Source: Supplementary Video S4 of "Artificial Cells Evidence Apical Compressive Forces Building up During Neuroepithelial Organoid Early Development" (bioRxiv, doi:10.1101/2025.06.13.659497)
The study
The authors make "artificial cells", fluorinated-oil (Novec 7500) microdroplets coated with an engineered albumin nanosheet that carries cadherin receptors. They mix them with human iPSCs so that they are taken up as embryoid bodies form, then use them to probe mechanical forces as the embryoid bodies are turned into neuroepithelial organoids.

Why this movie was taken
It follows one organoid seeded with E-cadherin-coated artificial cells during days 2-3 after neuroectodermal induction; in the protocol, differentiation medium with Matrigel is added at day 2. It is a single-panel, transmitted-light, greyscale time-lapse with no fluorescent marker; no inhibitor is mentioned for this movie. The droplets are oil spheres; the study makes batches of about 8 and 30 µm, and the size used here is not stated. The printed clock runs from 2022-11-05 12:55 to 2022-11-06 12:41, about 24 h. The frame interval is not stated. Scale bar 100 µm.

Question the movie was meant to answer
How do the shape, surface and size of an organoid seeded with artificial cells behave over this day, and where are the droplets during it?

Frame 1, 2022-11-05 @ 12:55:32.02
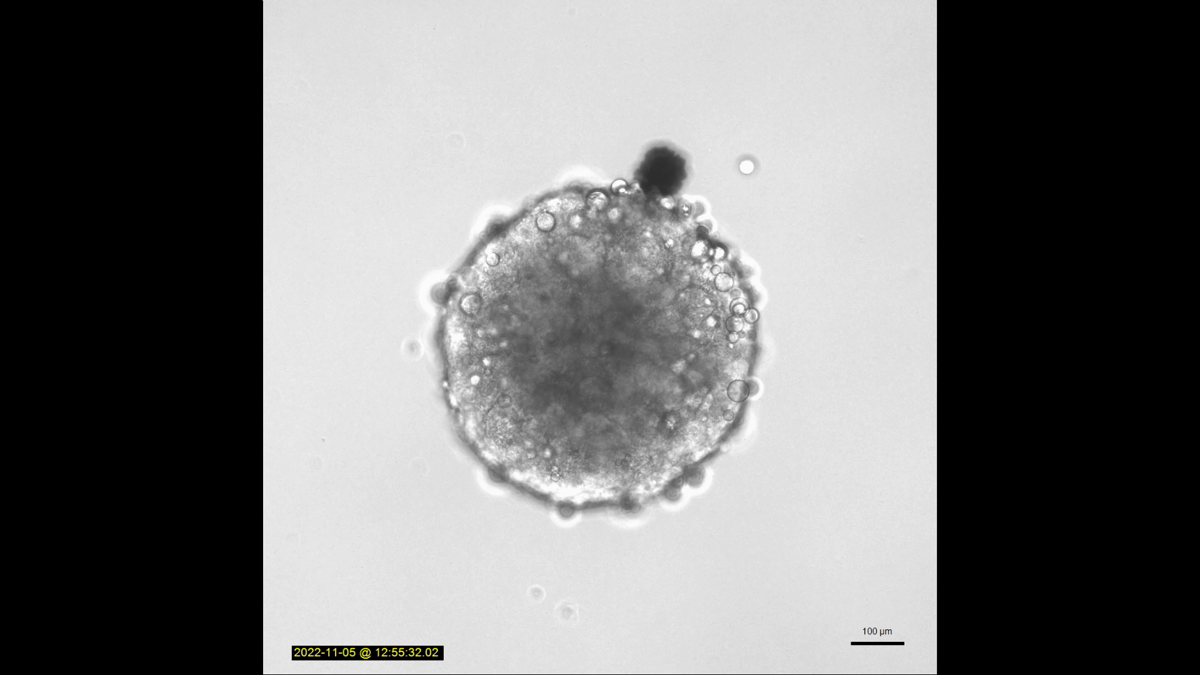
The iPSCs here have packed into a single compact embryoid body, roughly 600 µm across, that is being steered toward neuroectoderm. In such aggregates, E-cadherin joins neighbouring cells and couples their contractile actomyosin cortices, which gives the tissue a surface tension that rounds it up. As neural fate is adopted, the cells normally elongate, polarise and form epithelium, and in other brain organoids Matrigel speeds this and promotes budding (PMC10646563, PMC12390842). The artificial cells are passive oil spheres whose albumin coat presents E-cadherin, so cells can bind them as if they were neighbours. Unlike real cells, they neither divide nor crawl, so their positions and any distortion report how the tissue moves and pushes.

At the start, the body is nearly circular, with a paler rim around a dark core where thicker tissue blocks more light, suggesting cohesive, tension-rounded tissue. Its surface is studded with smooth, even bumps of about 30-40 µm, too large for single iPSCs and probably droplets clinging to the outside, slightly out of focus. Sharp-edged spheres of about 20-40 µm, best matching the larger batch, lie mainly near the periphery and cluster along one flank; they look round, so no strong squeezing is evident. In projection, some could sit on the surface, and smaller rings and bright spots across the face show that the core could hide others. An opaque clump lies beside the body, perhaps dead cells or debris.

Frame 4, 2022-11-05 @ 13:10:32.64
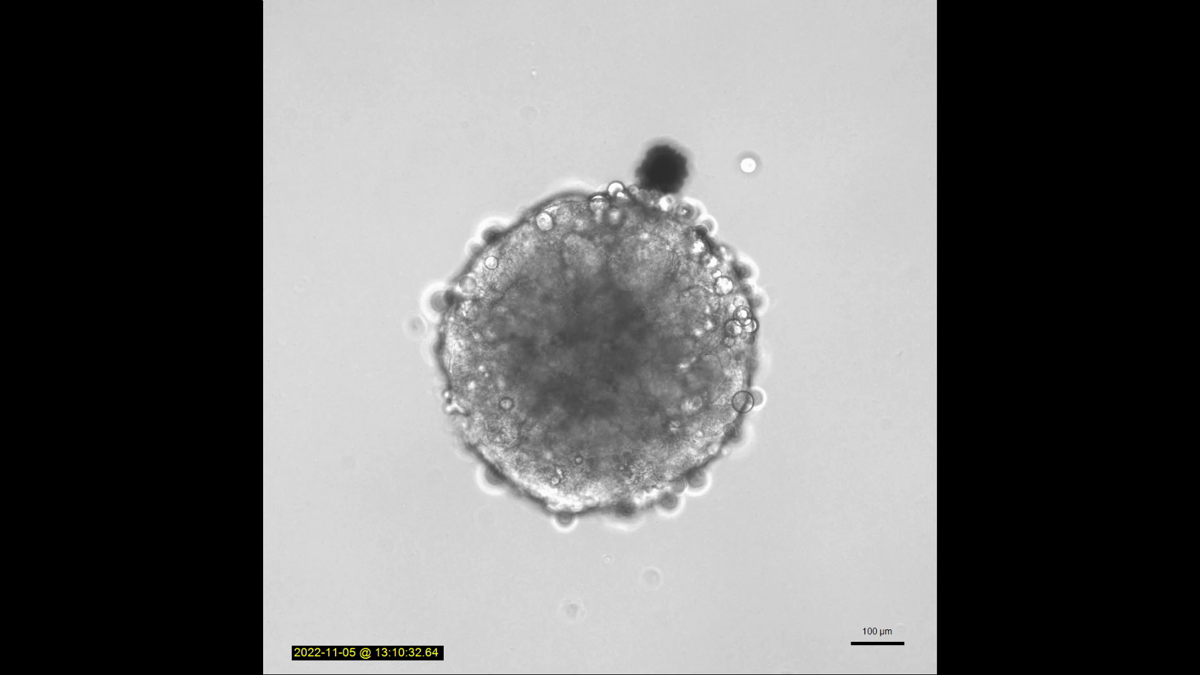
Over these 15 minutes the embryoid body holds its size and near-circular outline, so cohesion and cortical tension are still holding the tissue together, with no sign of fast contraction, budding or spreading. Most peripheral droplets and surface bumps shift by only about 5-20 µm, largely in the same direction. On one flank a large droplet and the bump beside it move together. This fits the whole body settling or rolling slightly, perhaps in fresh or gelling medium, better than cells actively sorting the droplets.

The droplets are still seen mainly near the periphery and still look round, so no strong squeezing is detectable. A small ring is now sharp inside the rim, and rounded paler patches stand out around the dark core. Since a slight roll or focus change could expose both, neither shows new droplet uptake or tissue reorganisation. Bumps still stud the surface. The opaque clump does not follow the tissue, so it is probably resting on the dish rather than held by the cells.

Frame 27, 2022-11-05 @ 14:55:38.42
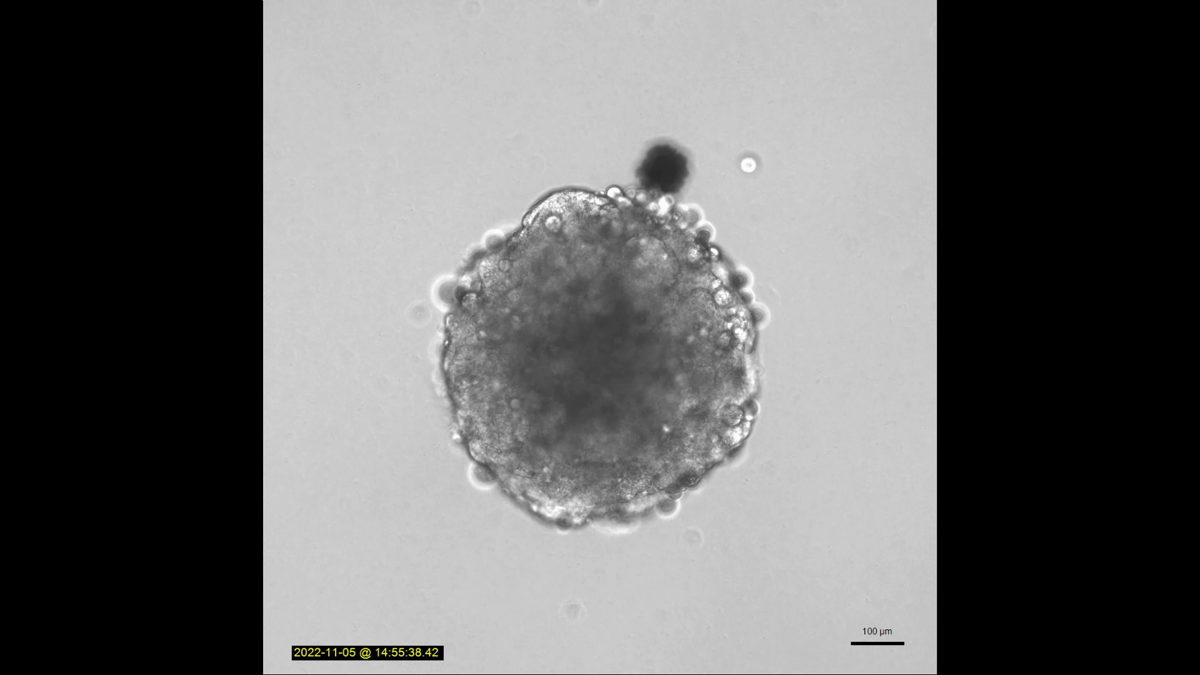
The embryoid body is starting to lose its near-circular form while its overall size hardly changes. Beside the opaque clump, the tissue margin now bulges out as a pale, sharply bordered lobe about 150 µm wide, set off by a notch, and the opposite lower flank looks flatter. The lobe became distinct between about 13:40 and 14:10 and then changed slowly, while its tip gained only 10-20 µm over the droplet at its base. Its appearance is too fast for proliferation alone: local relaxation of surface tension or tissue spreading may contribute, but slight rolling or refocusing could also have brought an existing swelling into profile.

On one flank, the large droplet that straddled the margin moved stepwise inward by about 20 µm, and tissue now lies outside it. This could be early envelopment, perhaps aided by cadherin adhesion, or rotation. Visible droplets remain peripheral and nearly round, but several are blurred. The smooth bumps along the margin keep their places, as expected for droplets held on the surface.

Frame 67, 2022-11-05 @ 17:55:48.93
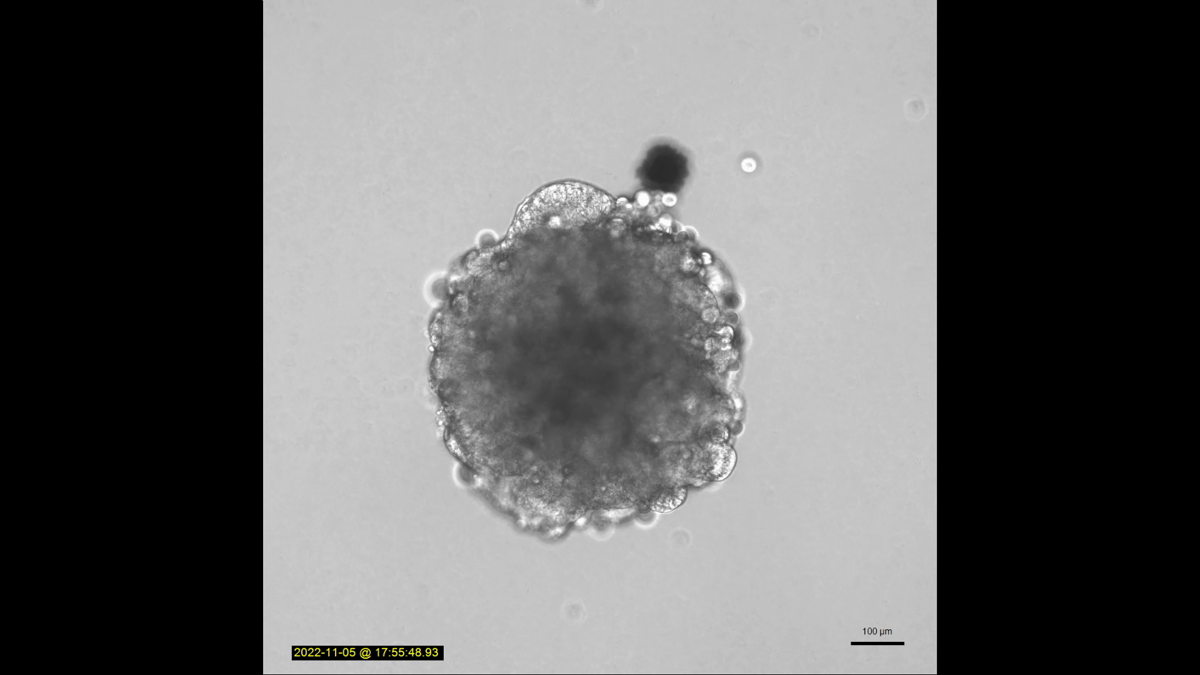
The embryoid body is now budding at several points while its main mass stays about 600 µm wide. The first lobe broadened steadily over three hours to nearly 200 µm and pushed further beyond its shoulders, which is hard to explain by refocusing and weakens rolling as its sole cause. On the opposite lower flank, two smaller pale lobes of about 50-70 µm emerged in turn: one was rounded and sharply bordered by about 16:10, the other became distinct from about 16:40. Fine lines reaching the margin of the second look like outlines of cells side by side, so these are cellular buds rather than clear fluid. Matrix-aided epithelial organisation, with cells rearranging where surface tension is locally lower, could probably produce such buds, but polarity and lumens cannot be seen here.

Visible droplets remain peripheral and nearly round. One stays at the base of the large lobe as its margin advances outward, and another lies beside a lower lobe, so the bulging tissue is not carrying these two to its tips. The body drifted sideways by about 25 µm, so small outward shifts on one side are not growth by themselves.

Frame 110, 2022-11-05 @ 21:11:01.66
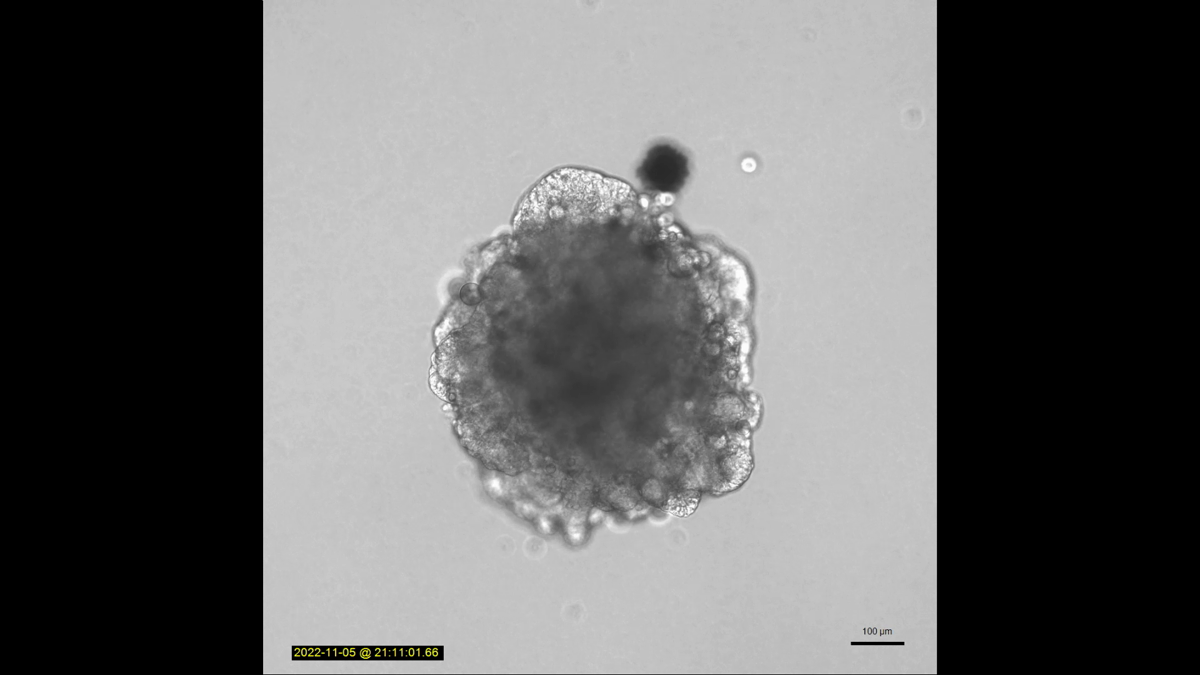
The embryoid body is now budding around most of its edge, and its outline is slowly expanding to about 620 µm across. The first lobe has broadened to roughly 230 µm and advanced another 25 µm. A pale, blurred shelf grew along the droplet-rich flank, mainly after the first hour, and a small lobe appeared later on the opposite side. Some buds stall while others grow: one lower lobe roughly doubled in size, but its neighbour stayed near 60 µm.

Tissue is also closing over the droplets on the surface. Bumps that protruded from the droplet-rich flank at 17:55 lie inside a smooth margin by about 19:00-20:00. Cells binding the E-cadherin coat and spreading around it could do this; slight rotation could contribute. The shelf now extends up to about 100 µm beyond one cluster, so the margin seems to be outgrowing its droplets.

The dark core stands out from a wider, paler rim, suggesting that cells are moving outward into thinner epithelial tissue. Proliferation may add volume, but expansion this uneven points to local remodelling.

Most droplets look round. One on the opposite flank looked slightly flattened where tissue overlapped it, then round again by 21:11; refraction through that tissue could do the same, so it is not evidence of force.

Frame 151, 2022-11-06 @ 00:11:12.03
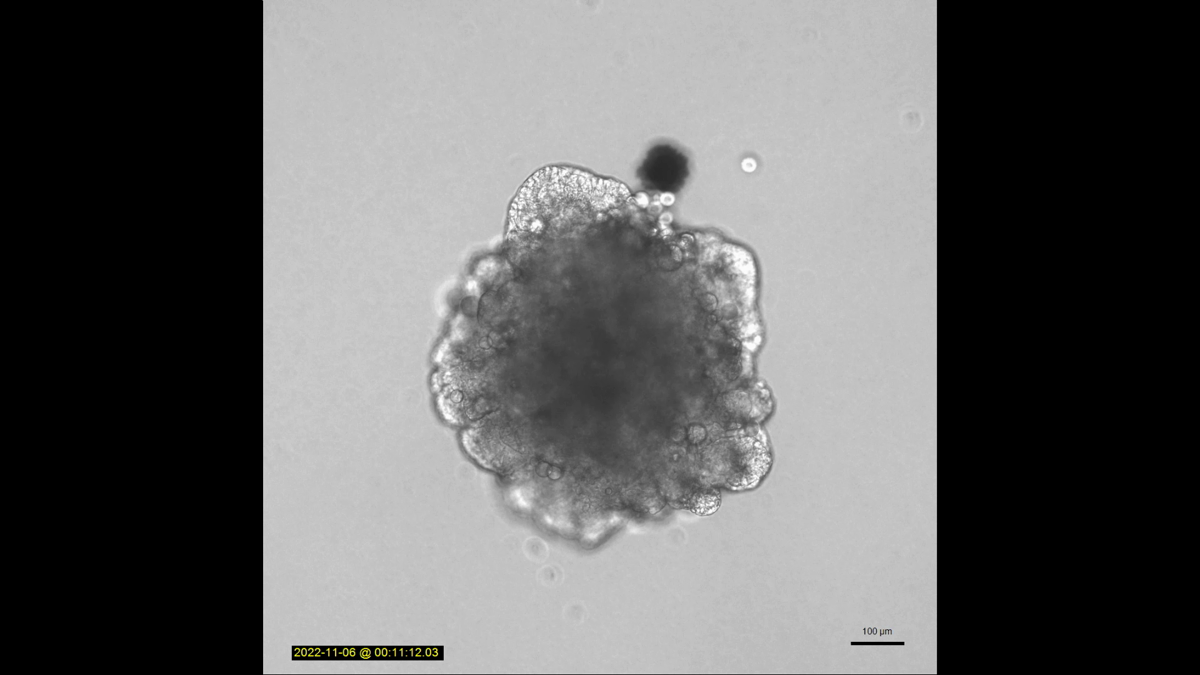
The buds are now maturing into broad, smooth-edged lobes separated by clefts, while the organoid widens only slightly, to about 650 µm. The first lobe has nearly stopped advancing but has spread sideways to about 240 µm. Fine lines now run inward from its margin, as expected if cells are elongating side by side into columnar neuroepithelium; in other brain organoids given Matrigel, cells align perpendicular to the surface (PMC12390842). By about 22:26 the larger lower lobe shows a similar pattern, with lines around a dark centre. This resembles a neural rosette, but polarity and a lumen remain unresolved. Along the lower edge, pointed bumps gradually merged into a smoother fold. The two lobes on the lower droplet-rich flank moved outward by about 30 µm, probably through growth plus slight drift.

Beside them, a droplet sharp from about 22:11 barely moved as the lobe edge advanced, which supports the margin outgrowing the droplets. Most visible droplets lie near lobe bases, but a small droplet-like sphere sits within a lobe on the opposite flank, so exclusion is incomplete. Newly sharp spheres may reflect focus or rolling rather than uptake. All still look round, giving no sign of strong squeezing.

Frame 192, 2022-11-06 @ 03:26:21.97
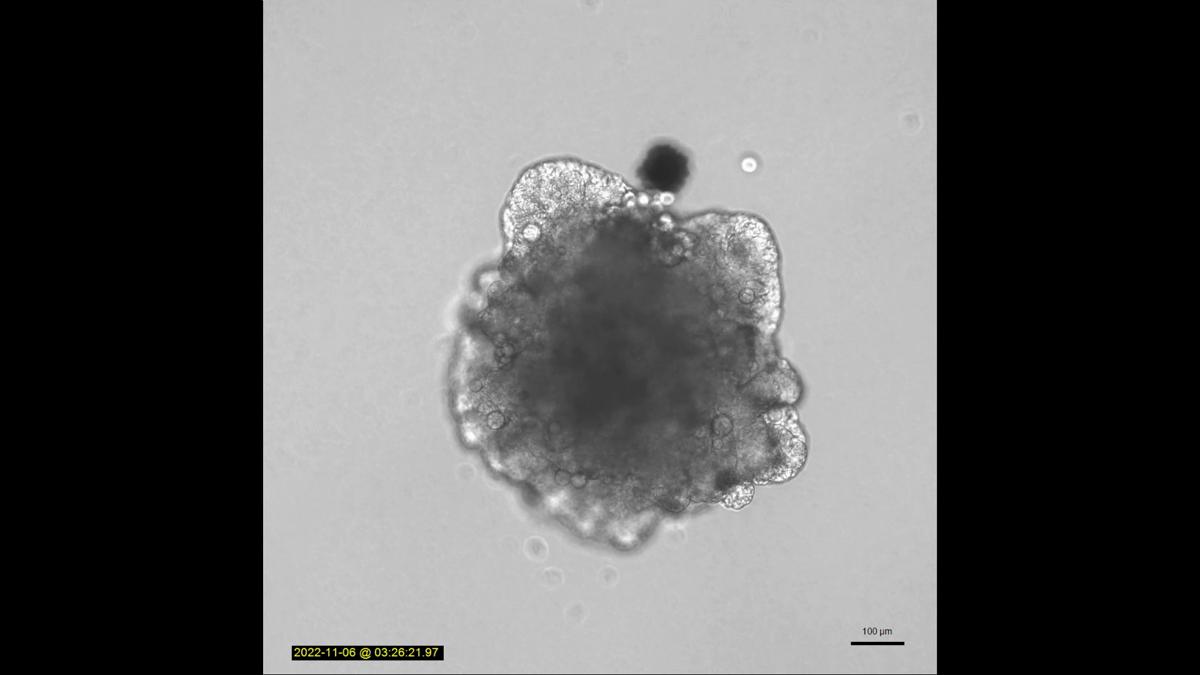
The organoid is still expanding by enlarging its lobes: its width gradually reaches about 680 µm, and its longer span, through the first lobe, about 740 µm. On the far side of the clump from the first lobe, a broad shoulder has swelled into a second large lobe, about 230 µm across, separated by a deeper cleft from the smaller lobes below. Its rim now has the fine texture of the first lobe, probably epithelium that is thickening and spreading through cell rearrangement and division. The first lobe stays near 240 µm wide.

The whole body also drifts about 30 µm and turns roughly 5° in plane, carrying droplets and lobes together, so outward displacement alone overstates growth. Relative to nearby droplets, though, the margins of the first lobe and a lower lobe advanced by about 20 µm, supporting real outgrowth. A droplet now sharp inside the second lobe, about 65 µm from its margin, again shows that exclusion is incomplete. Visible droplets remain round. The blurred opposite flank may have tilted, so its smoother outline is not reliable evidence of lobes fusing.

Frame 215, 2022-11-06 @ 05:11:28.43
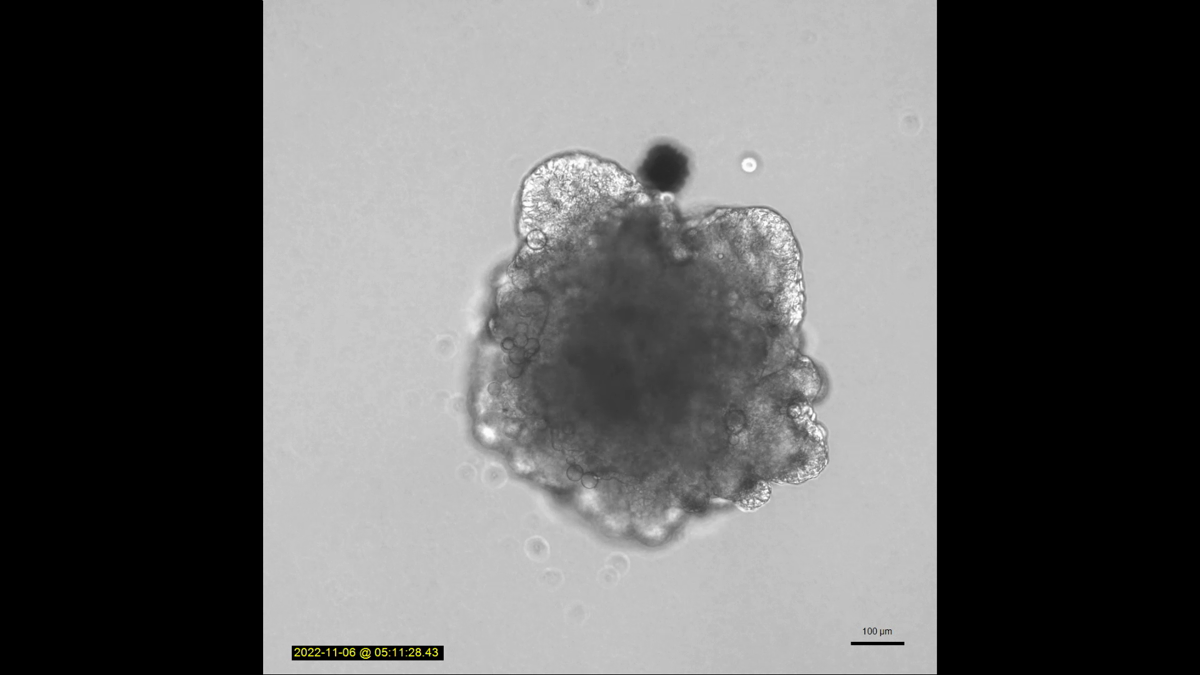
The organoid is now remodelling its lobes rather than gaining overall size: its width holds near 680-690 µm while it drifts steadily sideways by about 35 µm. The first lobe becomes more domed, and its tip moves about 25 µm farther from the droplet at its base. The second lobe gains less than 10 µm over its inner droplet, so drift explains most of its displacement. Fine lines perpendicular to both rims strengthen the case for elongated, columnar cells, probably neuroepithelial.

On the opposite flank, a tight cluster of about eight droplets gradually sharpens beside a curved tissue fold. A slight roll or tilt could reveal them, so this is not evidence of active sorting. Visible droplets still look round. Some blurred spheres are left beside the trailing flank as the body drifts, and by about 03:56 another has come to rest on clear dish beyond the lower edge. Some droplets therefore lie free on the dish, and a few may have been shed by the tissue.

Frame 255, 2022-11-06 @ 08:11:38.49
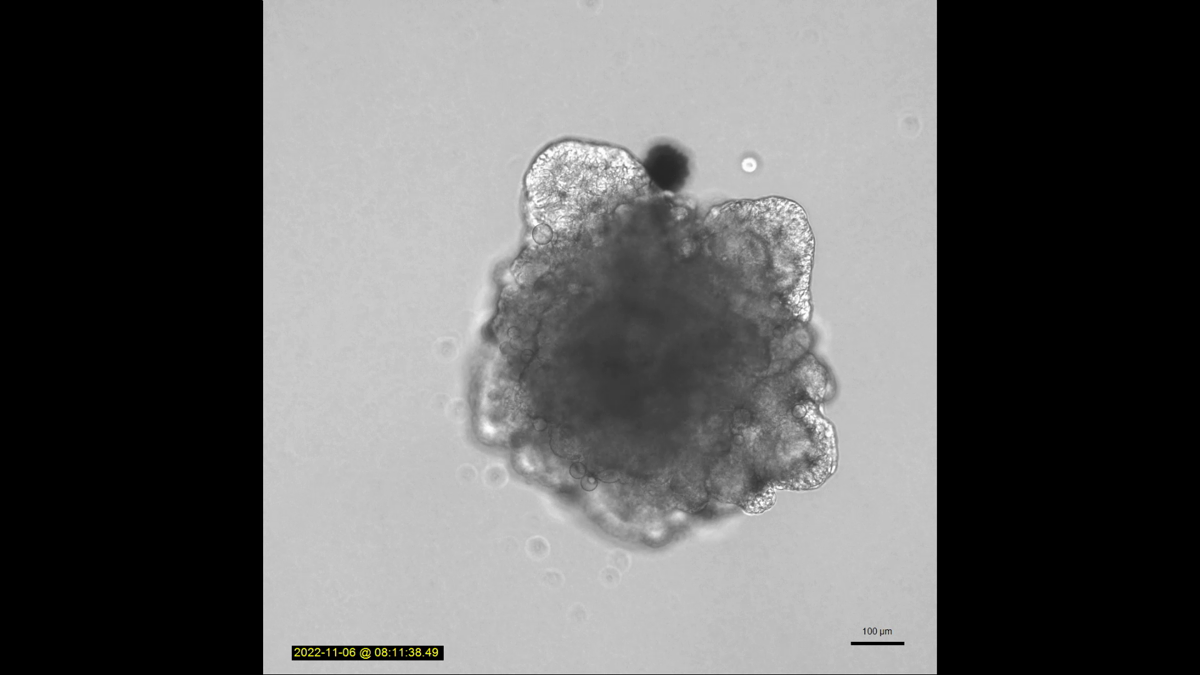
The organoid is growing outward again: its width rises from about 680 to 700 µm and its span through the first lobe reaches about 780 µm. The first lobe climbs steadily. Its tip moves about 25 µm while the droplet at its base moves only about 10 µm, so the tissue is really extending past the droplet. Part of the second lobe's roughly 20 µm displacement is shared motion, strongest in the last half hour. On the neighbouring lower flank, a notched lobe smooths into one broad crescent, probably as division and rearrangement make its epithelium more continuous.

Curved contours are now sharp behind the second lobe's pale rim. They could be the inner face of a thickened epithelium or a fold, but they sharpen late, so a focus change is possible and no lumen is established.

The tight droplet cluster and the second lobe's inner droplet have blurred from view, which supports tilt or refocusing rather than droplet loss. Droplets still visible are round, and the paired ones on the lower flank hardly move.

